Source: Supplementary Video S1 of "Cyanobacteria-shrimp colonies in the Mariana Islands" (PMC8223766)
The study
The authors study the filamentous marine cyanobacterium Moorena bouillonii and the snapping shrimp Alpheus frontalis that lives with it on coral reefs of Guam and Saipan. They use reef surveys and photographs, a culturing experiment with and without shrimp, and nutrient measurements of water from colonies and from the water column.

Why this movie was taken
It accompanies the introduction of the two partners and shows a shrimp together with filaments of the cyanobacterium. It is a single colour view in a round field on a black surround, apparently filmed through the eyepiece of a microscope. No stain or fluorescent marker is mentioned; the paper describes M. bouillonii colonies as deep red, but the orange tint here may partly come from the lighting. No treatment is stated. Place, date, magnification, scale and playback speed are not given, and no clock is printed. The file has 900 frames.

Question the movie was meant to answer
How does the shrimp behave towards the cyanobacterial filaments, and what, if anything, happens to their arrangement?

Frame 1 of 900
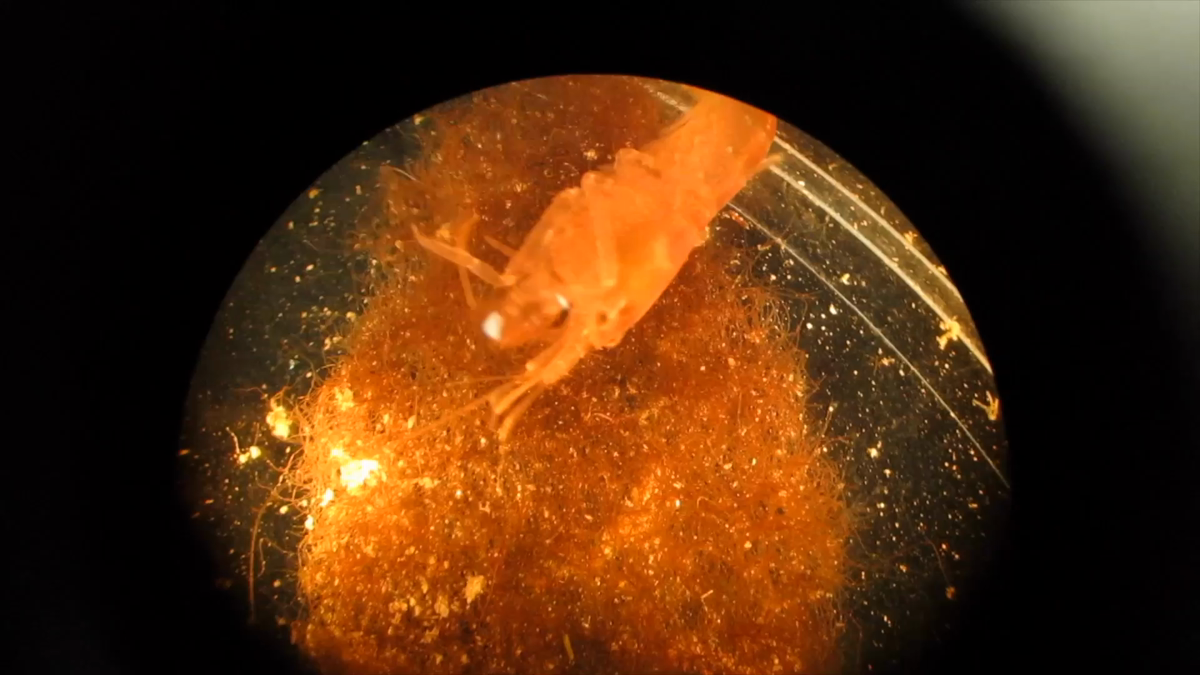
Two partners share the dish: the filamentous cyanobacterium Moorena bouillonii and the snapping shrimp Alpheus frontalis, which lives inside its colonies. Each Moorena filament is a chain of short, disc-shaped cells in a tough sheath, and filaments tangle into a felt. Phycobilin pigments, which harvest light for photosynthesis, probably contribute to the deep red reported for colonies, though the lighting prevents judging pigment here. From other work, A. frontalis draws such filaments together with its legs into tubes or sheets that shelter it, and also feeds on them. Its excreted nitrogen might in turn feed the cyanobacterium, which would fit the study's nutrient measurements. The movie asks whether handling by the shrimp reorganises the filaments.

At the start, the cyanobacterium already forms a dense, cohesive mat, with single filaments fraying from its margins and pale particles caught in it or scattered around it. The shrimp lies across the mat, its head over the felt, its antennae reaching forward and slender limbs extended to one side. It is exposed rather than enclosed in a tube, at least in this view. A single frame cannot show whether those limbs are gripping, probing or merely resting, nor whether the shrimp helped build this mat.

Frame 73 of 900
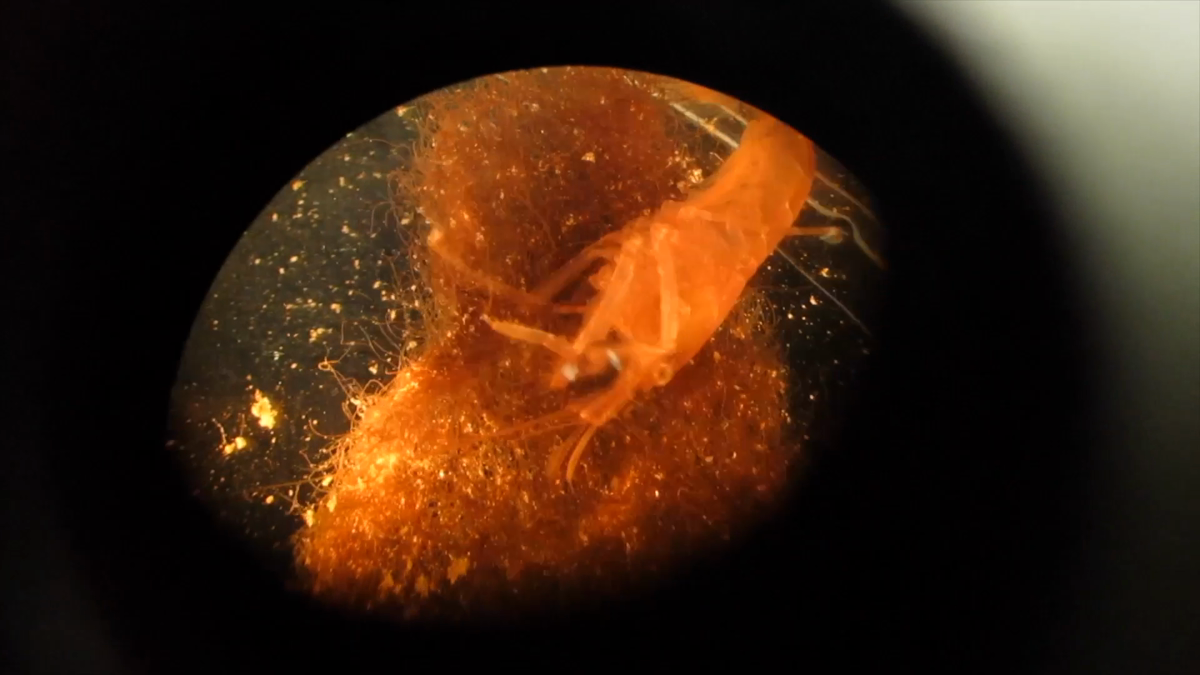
The shrimp is now actively handling the mat, which settles the earlier uncertainty about whether its legs were merely resting. It first slides bodily toward the opposite side of the mat, rolling its underside into view, and the near margin comes in with it before springing almost all the way back. A second pull follows with the trunk nearly still: the slender legs reach over the margin and fold, the felt blurs inward, holds briefly, then gives back only part, leaving a deeper indentation beside the legs. Both shifting the body and flexing the legs can therefore haul felt. The opposite margin barely changes, so this is a local pull rather than drift of the whole mat. Gliding or growth of the filaments would be too slow and diffuse; tangled, sheathed filaments probably transmit the tug as one fabric.

Pale tips sit at the ends of long, slender legs that reach the margin at one moment and the mouth or abdomen at the next, probably the small-pincered second legs, but no feeding is resolved. The upturned underside would suit gathering felt around itself. No seam or lasting fold is evident yet.

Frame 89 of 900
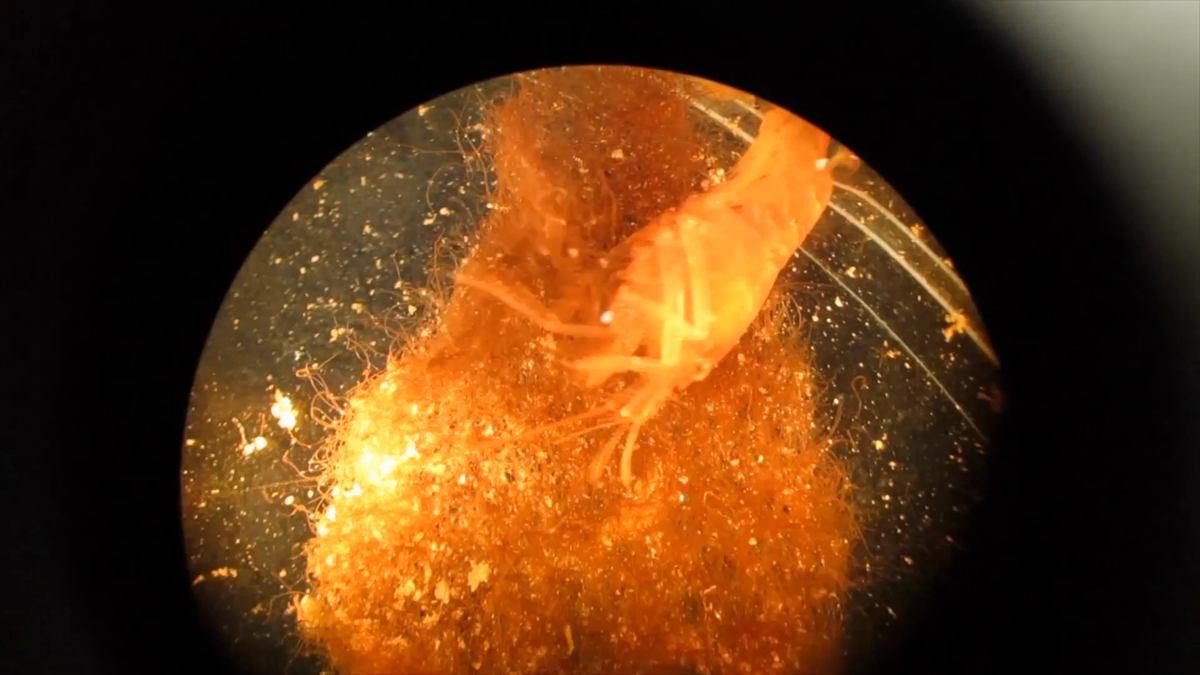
The shrimp pulls again, and this time the felt stays drawn in to the end of the interval. As its legs fold, the mat margin alongside its body sweeps quickly toward it, then holds in its new position. Measured against loose particles, this stretch of mat becomes visibly narrower, while the thicker felt ahead of the head keeps its place; the mat's apparent enlargement there is only more of it coming into view.

The two white-tipped appendages swing together as the margin comes in, and a slender leg then stretches back out to the notch. This reach, pull and reach again looks like hauling in fabric, probably with small pincers, though no tip is seen gripping a filament. In related tube-building alpheids, shrimps on their backs draw mat edges together and stitch them with slender legs. The inward hold fits that first step, but no second edge meets it yet, and foraging remains possible.

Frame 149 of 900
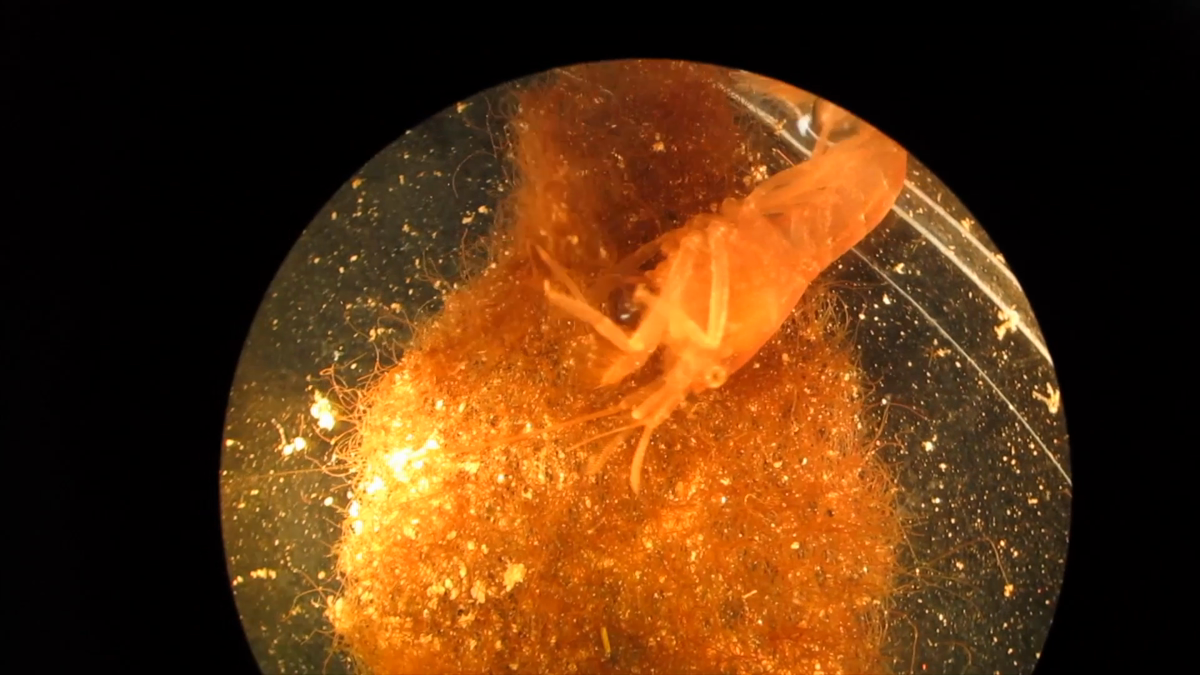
The felt springs back and the shrimp hauls it in again, with wide leg sweeps in between. Measured against loose particles, the narrowed edge slackens until, by the middle of the interval, it lies about where it was before the last pull. The legs then fold, the edge returns to nearly the same narrow position, and it is already easing at the end. Recoil after each pull suggests elastic felt whose new shape depends on leg tension, with no join yet fixing it.

Between and during these pulls a slender, pale-tipped limb crosses three times to the opposite side of the body, over the felt there, while other limbs reach back along the abdomen. The body also pivots slightly, so the underside and an eye show more clearly. In other alpheids the small-pincered second legs serve both grooming and handling of material, which fits such varied use. On the opposite side, a loose filament beyond the margin uncurls, perhaps stirred by the leg's current, but that margin is not drawn in. The shrimp could be searching for a second edge or grooming; these frames cannot separate the two.

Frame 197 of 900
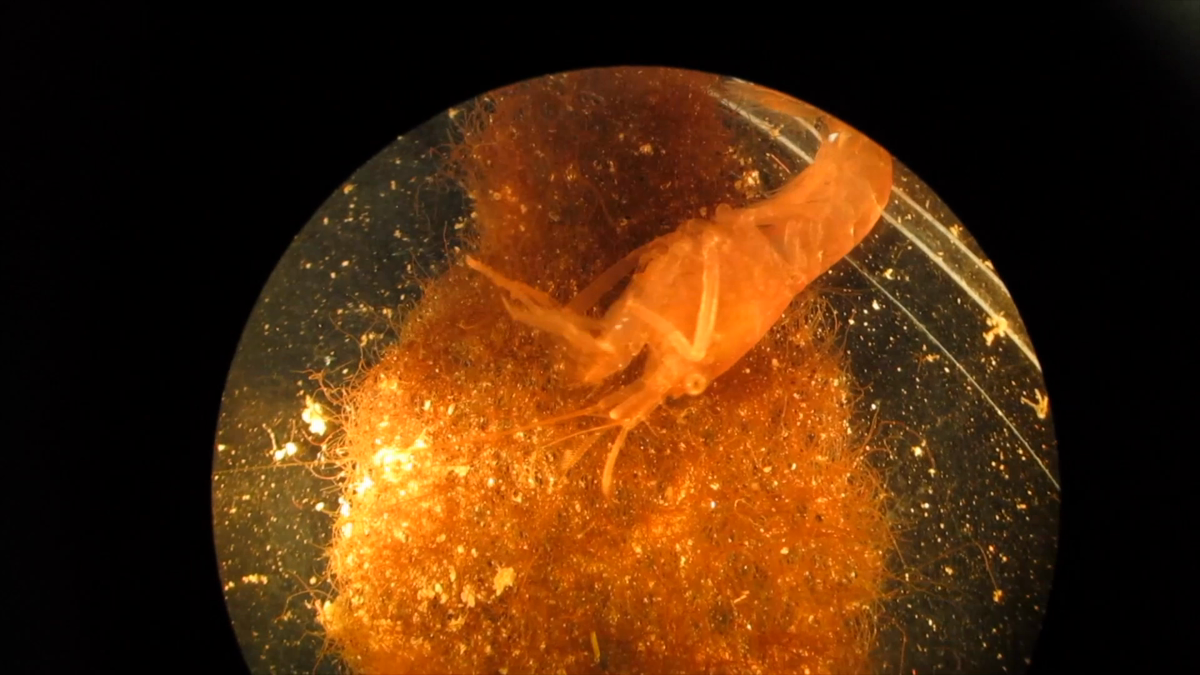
The felt gives back what the last pull had gained while the shrimp keeps working the same margin. Measured against loose particles, the edge moves outward in two steps, first as a long, slender leg stretches beyond it early on, then again late as the legs reach out to it once more. By the end it lies about where it did before the pulls of the last two notes. The visible opposite margin hardly moves. This repeats the earlier slackening and fits leg tension holding the felt, with the sheathed mesh recoiling when it eases. A push from the outstretched leg is also possible.

White tips appear alternately out toward the felt and back near the mouthparts, which would fit gathering, picking off food or cleaning the pincers, but no filament is seen being carried. One leg also crosses briefly over the felt on the far side, without drawing that margin in. So the handling deforms the mat, but no join has yet fixed it in place.

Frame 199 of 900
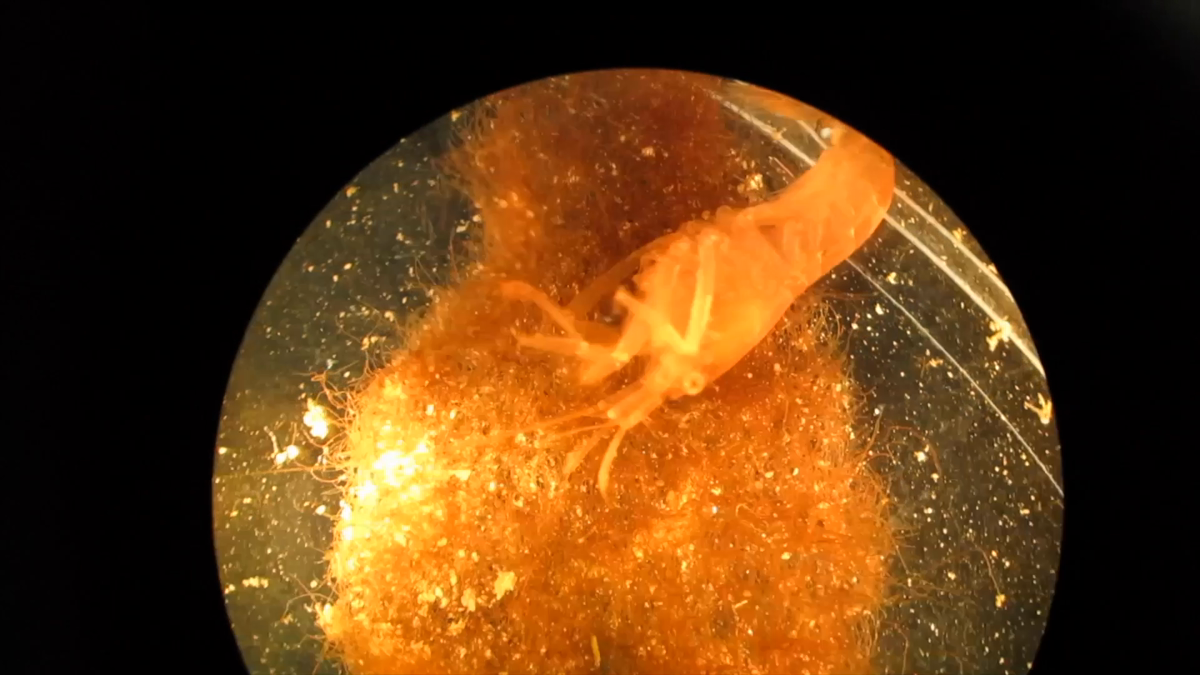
The shrimp begins another rapid pull, flexing the legs it had stretched over the near mat edge. The longest leg bends sharply and its tip comes back toward the body, while a second leg separates from it. The eye, antennae and trunk hardly move, so the stroke comes from the leg joints rather than a lunge of the whole animal.

The felt next to the retreating tip shifts slightly the same way and blurs, and the notch beside it sharpens. A little farther along this edge, filaments bunch into a small bulge, whereas the opposite margin stays put. Sheathed, tangled filaments would probably carry a local tug this quickly, and the direction fits pulling better than pushing. The overall brightening is a lighting or exposure change, and the softer image hides whether the tip holds any filaments; current from the stroke could add to the movement. It is too brief to show whether the felt will stay gathered.

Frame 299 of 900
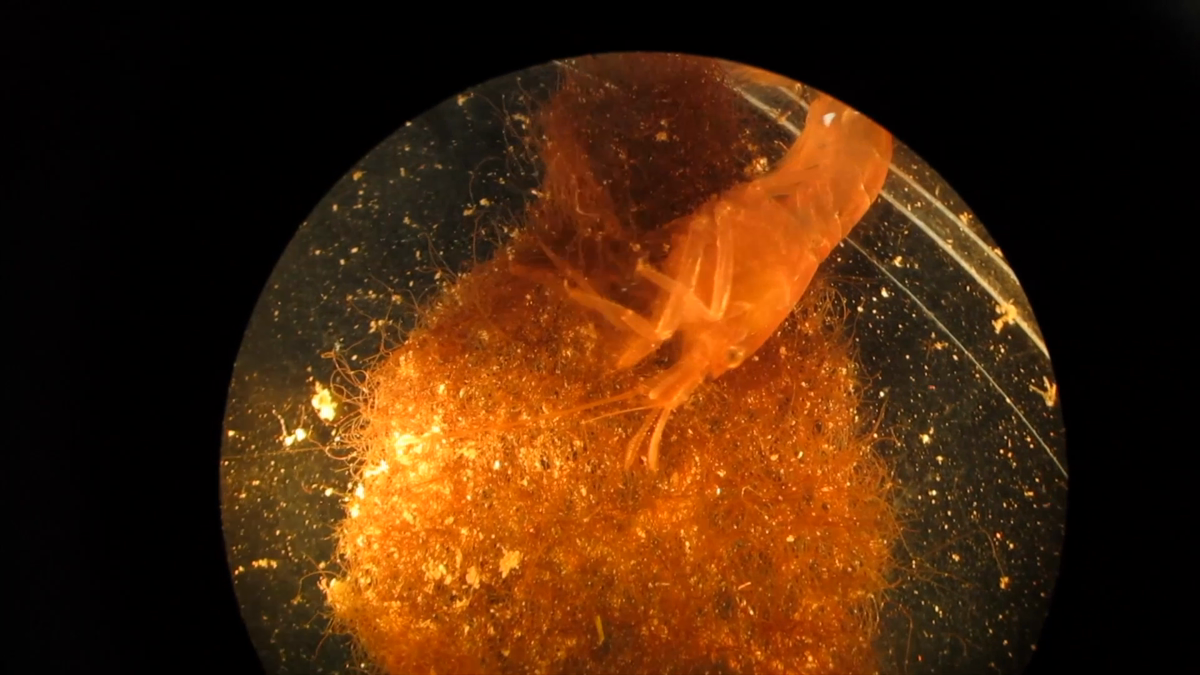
The shrimp gathers the near side of the narrow felt further and now keeps it there far longer than after any earlier pull. It does so in steps: the long legs reach over the margin, the margin comes well inward and stays in, another reach is accompanied by one brief partial recoil, and a second pull restores the narrowing and carries it slightly further to the end. Loose particles and the opposite margin barely move, so the mat is still deforming on one side.

Strands beside the legs now run obliquely and converge toward the shrimp, as entangled filaments would if sheath friction passed tension along them. Repeated pulls suit an elastic felt, though slippage between filaments could make each pull partly lasting, which would also lengthen the hold. Another pale-tipped limb reaches back near the abdomen, perhaps to brace, groom or handle felt there. This strengthens gathering over casual grooming, but no stitch or closed tube is visible. Because legs stay out in the felt throughout, the long hold may still depend on their tension.

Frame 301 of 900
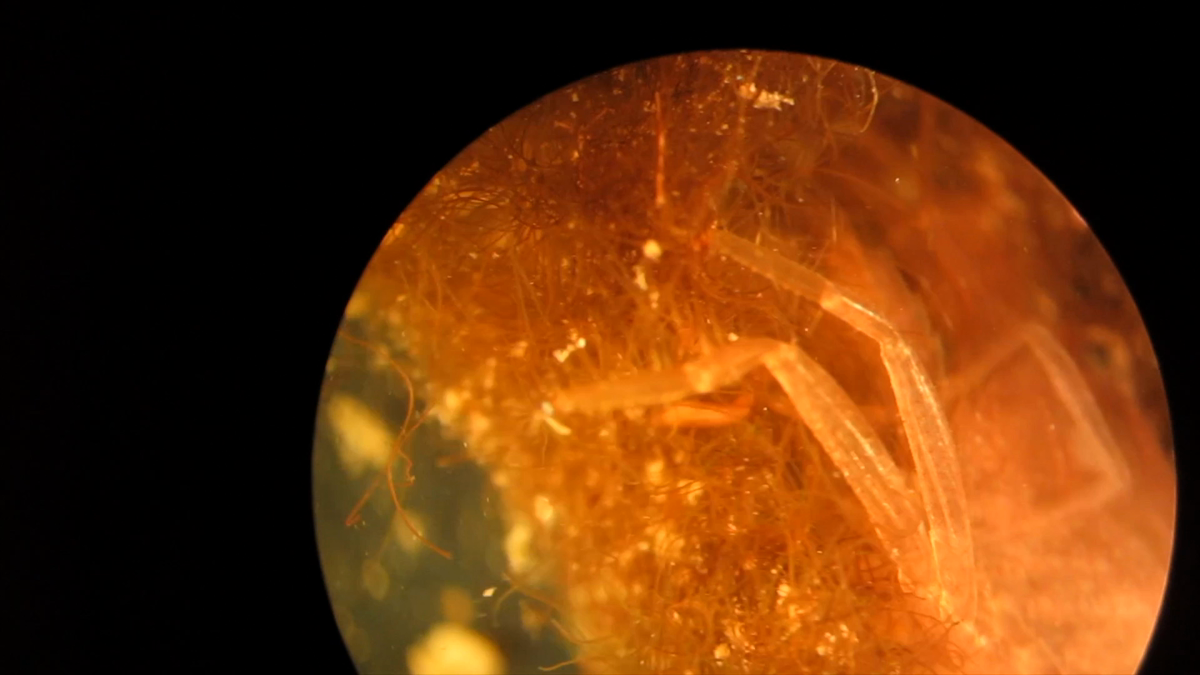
The shrimp's long, jointed legs now reach directly into the felt, with their ends lost among curling Moorena filaments. The recording has cut to a closer view, so the changed pose and mat outline cannot be read as movement since the last note, and we cannot tell whether this is the same pull.

Two legs lie side by side and bend at clear joints, while another is folded farther back over the body. Streaks inside their translucent segments are probably muscle and tendon, the machinery for the joint-driven strokes seen earlier. The two nearer legs seem to have a long segment, a short one and another long one. That fits walking legs better than the small-pincered second legs, whose wrist is subdivided in other alpheids, so my suggestion that pincers do the hauling is less secure. Filaments loop across one another in many directions, supporting entanglement as the way tugs spread, but no gripped strand or stitch is visible.

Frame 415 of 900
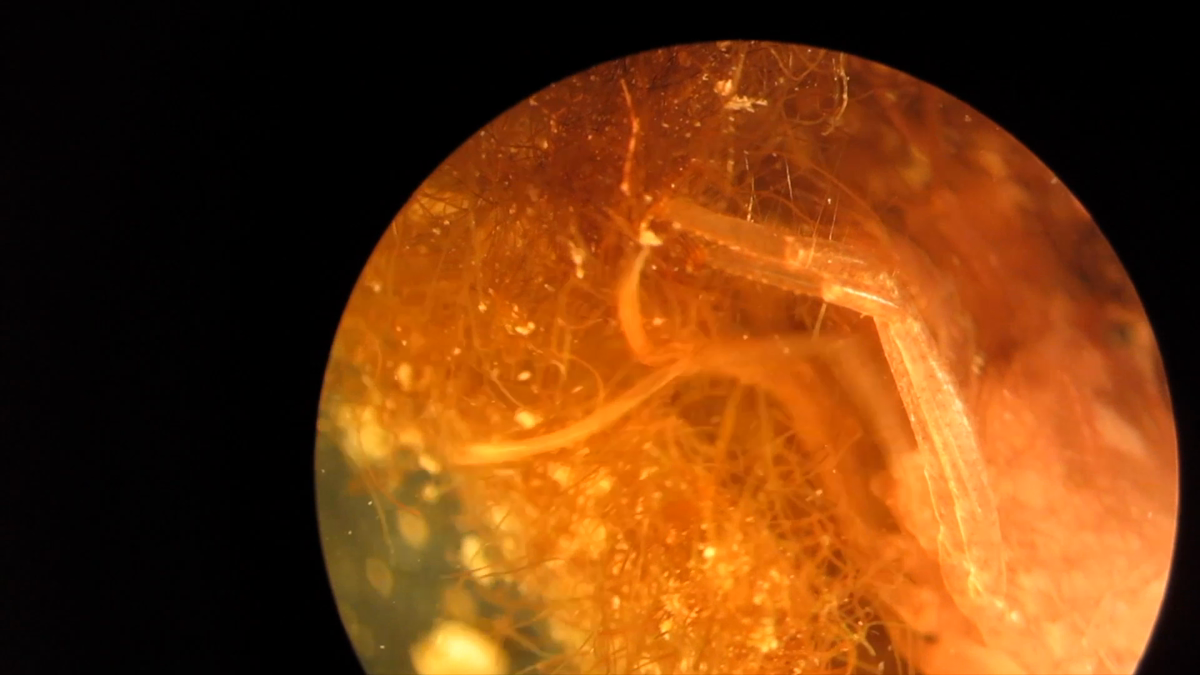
The shrimp now appears to divide the work: long walking legs stay planted while more slender limbs work the felt. Early on, the two walking legs come to lie almost together, their ends buried among Moorena filaments, and they then barely move. Meanwhile a thin limb reaches out with a pale tip, withdraws, reaches again, sweeps toward the mat margin and finally stretches across the felt, as what looks like a second one curls toward the planted leg ends.

These thin limbs bow smoothly along their length, which fits second legs with a many-jointed wrist. That restores pincered legs as likely felt handlers, which I had made less secure in the last note; the walking legs may brace or hold it.

Against the stationary particles beyond it, the margin bulges outward, draws in around the sweep, then spreads again as the limb extends. The felt therefore still yields elastically. Probing or picking food remains possible, since no strand is seen being threaded and no seam forms.

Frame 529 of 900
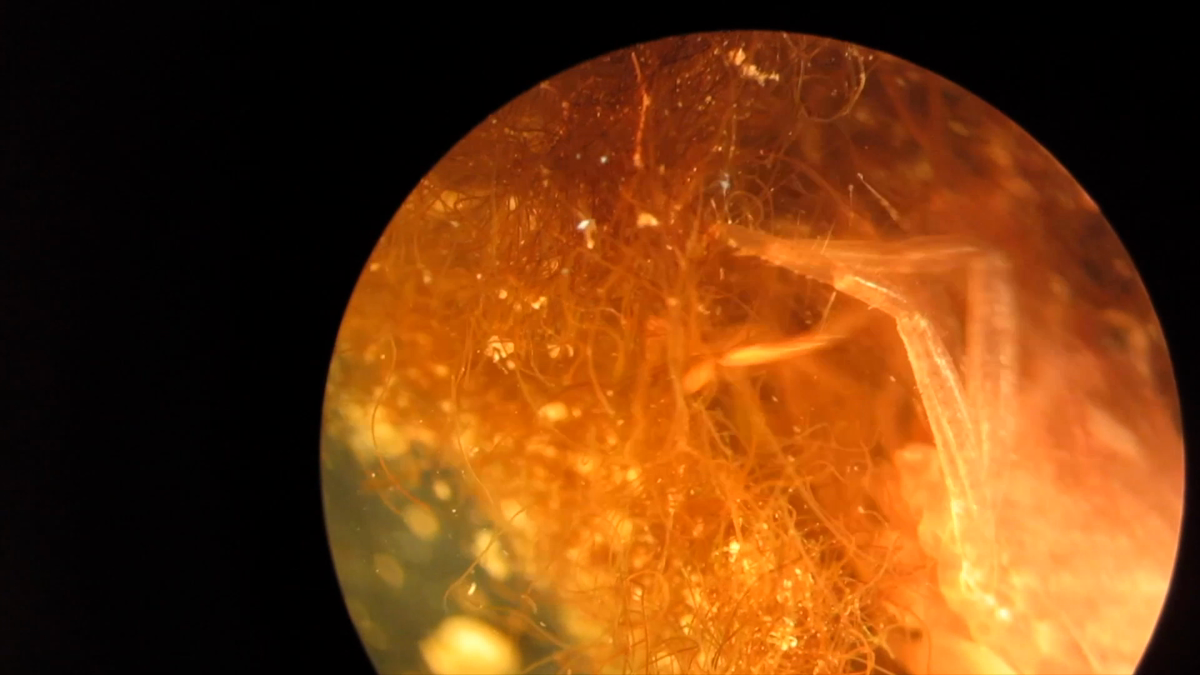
The shrimp makes one strong, short pull on the felt and then brings a walking leg into the work. First, one slender limb reaches past the mat's outer margin while another works beside the planted walking-leg ends, and pale tips flash at both. One of these limbs looks ringed along part of its length, as a many-jointed wrist would, which strengthens their reading as second legs; in a related Alpheus that wrist has five articles [PMC3332024].

Midway, as a slender limb withdraws, the outer margin sweeps far inward against the particles beyond it, holds only briefly, then spreads back to where it began. At the same moment one walking leg lifts and settles beside its partner, and felt near the planted ends starts to shift away from the body. This would squeeze the mat between a brace and a pull, though the complete recoil shows nothing was fastened.

Later the slender limbs converge over the inner felt, and a walking leg lifts again and reaches in beside them, its spiny end among filaments. Bracing is therefore intermittent, and walking legs also handle felt. No filament is visibly carried and no seam is visible.

